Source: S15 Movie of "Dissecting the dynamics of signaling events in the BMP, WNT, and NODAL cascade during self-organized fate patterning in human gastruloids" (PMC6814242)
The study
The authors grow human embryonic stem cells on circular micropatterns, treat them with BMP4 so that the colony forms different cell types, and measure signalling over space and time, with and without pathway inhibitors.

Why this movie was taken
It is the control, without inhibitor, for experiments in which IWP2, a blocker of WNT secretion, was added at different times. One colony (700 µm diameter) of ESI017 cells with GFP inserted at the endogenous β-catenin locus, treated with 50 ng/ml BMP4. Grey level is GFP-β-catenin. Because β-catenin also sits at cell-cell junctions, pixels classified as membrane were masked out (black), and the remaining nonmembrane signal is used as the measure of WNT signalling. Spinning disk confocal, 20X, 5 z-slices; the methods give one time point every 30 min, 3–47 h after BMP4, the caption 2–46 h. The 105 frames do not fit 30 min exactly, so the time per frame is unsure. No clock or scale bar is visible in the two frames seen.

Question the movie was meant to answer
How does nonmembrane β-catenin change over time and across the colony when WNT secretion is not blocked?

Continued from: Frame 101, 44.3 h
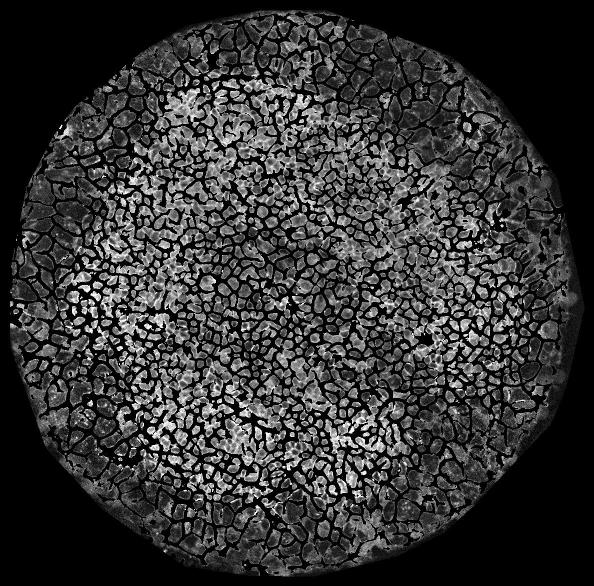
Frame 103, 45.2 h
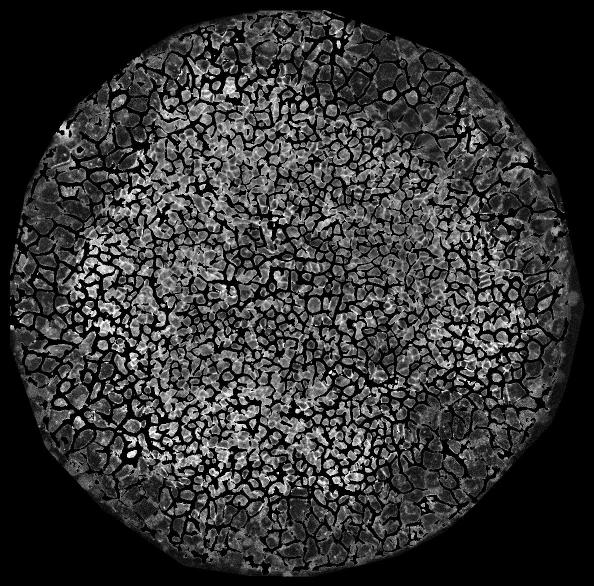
Cells in the interior hold their nonmembrane β-catenin while the belt outside them fades, so the colony is losing its ring-like contrast. The belt 100-150 µm from the edge has dropped since 43.0 h, whereas the centre has not, leaving only a modest step between them. WNT probably still restrains the destruction complex across the packed region, with its outer part now past its peak. The left flank, which had eased at 44.3 h, partly recovers by 45.2 h, while the upper-left shoulder and lower sector soften, so the belt is clearest on the flanks. Two frames alone could not separate decline from flicker, but the average fall spans several.

The broad, dim rim cells persist. The thick junctions along the upper border are broken up by 45.2 h, which weakens my suggestion of lasting tension there.

The focus right of centre relaxes by 44.7 h. Just above centre, a ragged bright cell appears at 44.7 h, leaving small bright fragments among drawn-in junctions at 45.2 h, so extrusion or death is likely. At upper right, a rounded cell is replaced by two small bright profiles at 44.7 h; division would fit, but so would fragmentation.

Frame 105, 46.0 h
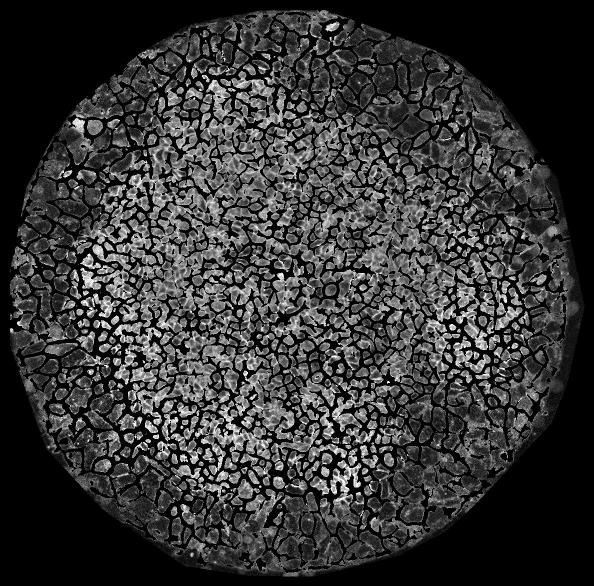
Cells across the packed interior end the movie holding raised nonmembrane β-catenin, consistent with WNT continuing to restrain the destruction complex. The left and right flanks and the lower-left sector stay brightest. The upper-left shoulder and the outer side of the belt do not recover, so part of the softening at 45.2 h was a real decline. The centre is nearly as bright as the belt, and broad, dim cells still line the rim, reaching deepest at upper right and lower right. The mask removes less membrane from the interior than at 42-43 h, so some late brightness there is probably junctional.

Local turnover continues: bright cells crowd at the lower-left border at 45.6 h and disperse by 46.0 h, when another crowded patch stands out in the lower sector. The drawn-in junctions just above centre relax by 45.6 h.

Overall, the response emerged at about 23-24 h near the edge and moved inward at roughly 14 µm per hour, reaching the inner 100 µm or so by about 38 h, while the rim dimmed behind it. Cells of equal apparent size show the same rise, so packing is not the whole cause. A sister colony given IWP2 at 15 h still brightens from outside in, but its belt gains only about half as much, which suggests that secreted WNT accounts for part of the signal.

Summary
BMP4 acts on a disc of pluripotent epithelial cells. In such colonies, BMP signalling induces WNT, which blocks the destruction complex so that β-catenin not bound to cadherin accumulates. From 2 to about 21 h, cell interiors show no organised WNT response. Meanwhile the epithelium draws in at one margin, re-covers it by about 17 h, and tightens its junctions into a mesh that keeps thickening to about 30 h. From 23–24 h, cells 50–100 µm from the edge gain nonmembrane β-catenin, and by 30–36 h they form an uneven belt around a dimmer centre.

The response then travels. The point of half-maximal rise passes 90 µm from the edge at about 29 h, 150 µm at 34 h and 230 µm at 38 h, roughly 14 µm or one cell diameter per hour. From about 27 h the cells nearest the edge become broad and dim, and this rim deepens to 70–80 µm in most sectors and over 100 µm at upper right and lower right. After 43 h the outer belt fades while the centre holds, so by 46.0 h the packed interior is almost evenly bright. Brief convergences of junctions recur throughout the second half, probably from contraction or extrusion.

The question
With WNT secretion intact, nonmembrane β-catenin is low and unpatterned for about 20 h, rises first near the edge, and moves inward as a front while the edge itself dims. The front is clear in the average around the colony, though single frames look patchy. Cells of equal apparent size brighten in the same order, and most of the interior rise (30–42 h) happens while the masked share of that region changes little, so packing and residual junctions do not explain it all. After 43 h the mask removes less membrane from the interior, and the last part of the central brightness is less certain. Part of the abrupt changes at 19.8 and 32.0 h is shared by sister colonies and is imaging.

The companion colonies, one each, bear on the cause. With BMP signalling blocked from 0 h by LDN, no belt or dim rim forms, although the sheet still retracts and re-covers its disc. With IWP2 from 15 h, the signal still rises from outside in, but the belt gains only about half as much. With IWP2 from 30 h, a front still reaches the centre at about 39 h. Secreted WNT therefore probably sets much of the size of the rise, but its continued secretion does not appear necessary for the inward movement.

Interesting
Broad, dim rim cells meet packed, brighter cells at an abrupt border (42.2 and 46.0 h). In other BMP4-treated micropatterned colonies, extraembryonic-like cells resemble trophectoderm and amnion, and sort from ectoderm when mixed (PMC7728446). The border is clear; the identity here is a guess. Staining for GATA3, ISL1 and Brachyury, with height measured in z, would test identity and whether thinness explains the dimness.

Junctions converge into star-like foci that usually relax within an hour (such as 26.5 h). Extrusion from a compacting sheet is plausible, and I am moderately sure. Faster imaging with nuclear, myosin and caspase reporters would separate extrusion, contraction and death.

From about 43 to 46 h, the masked share falls from about 29% to 20% in the interior but stays near 28% in the belt. Interior cells may be weakening or tilting their junctions, or belt cells may be remodelling adhesion differently, perhaps at the start of an epithelial–mesenchymal transition. I am unsure, because cell height or mask performance could explain it, and both IWP2-treated sister colonies show a similar late fall. E- and N-cadherin and SNAI2 staining, with an independent membrane marker, would test this.

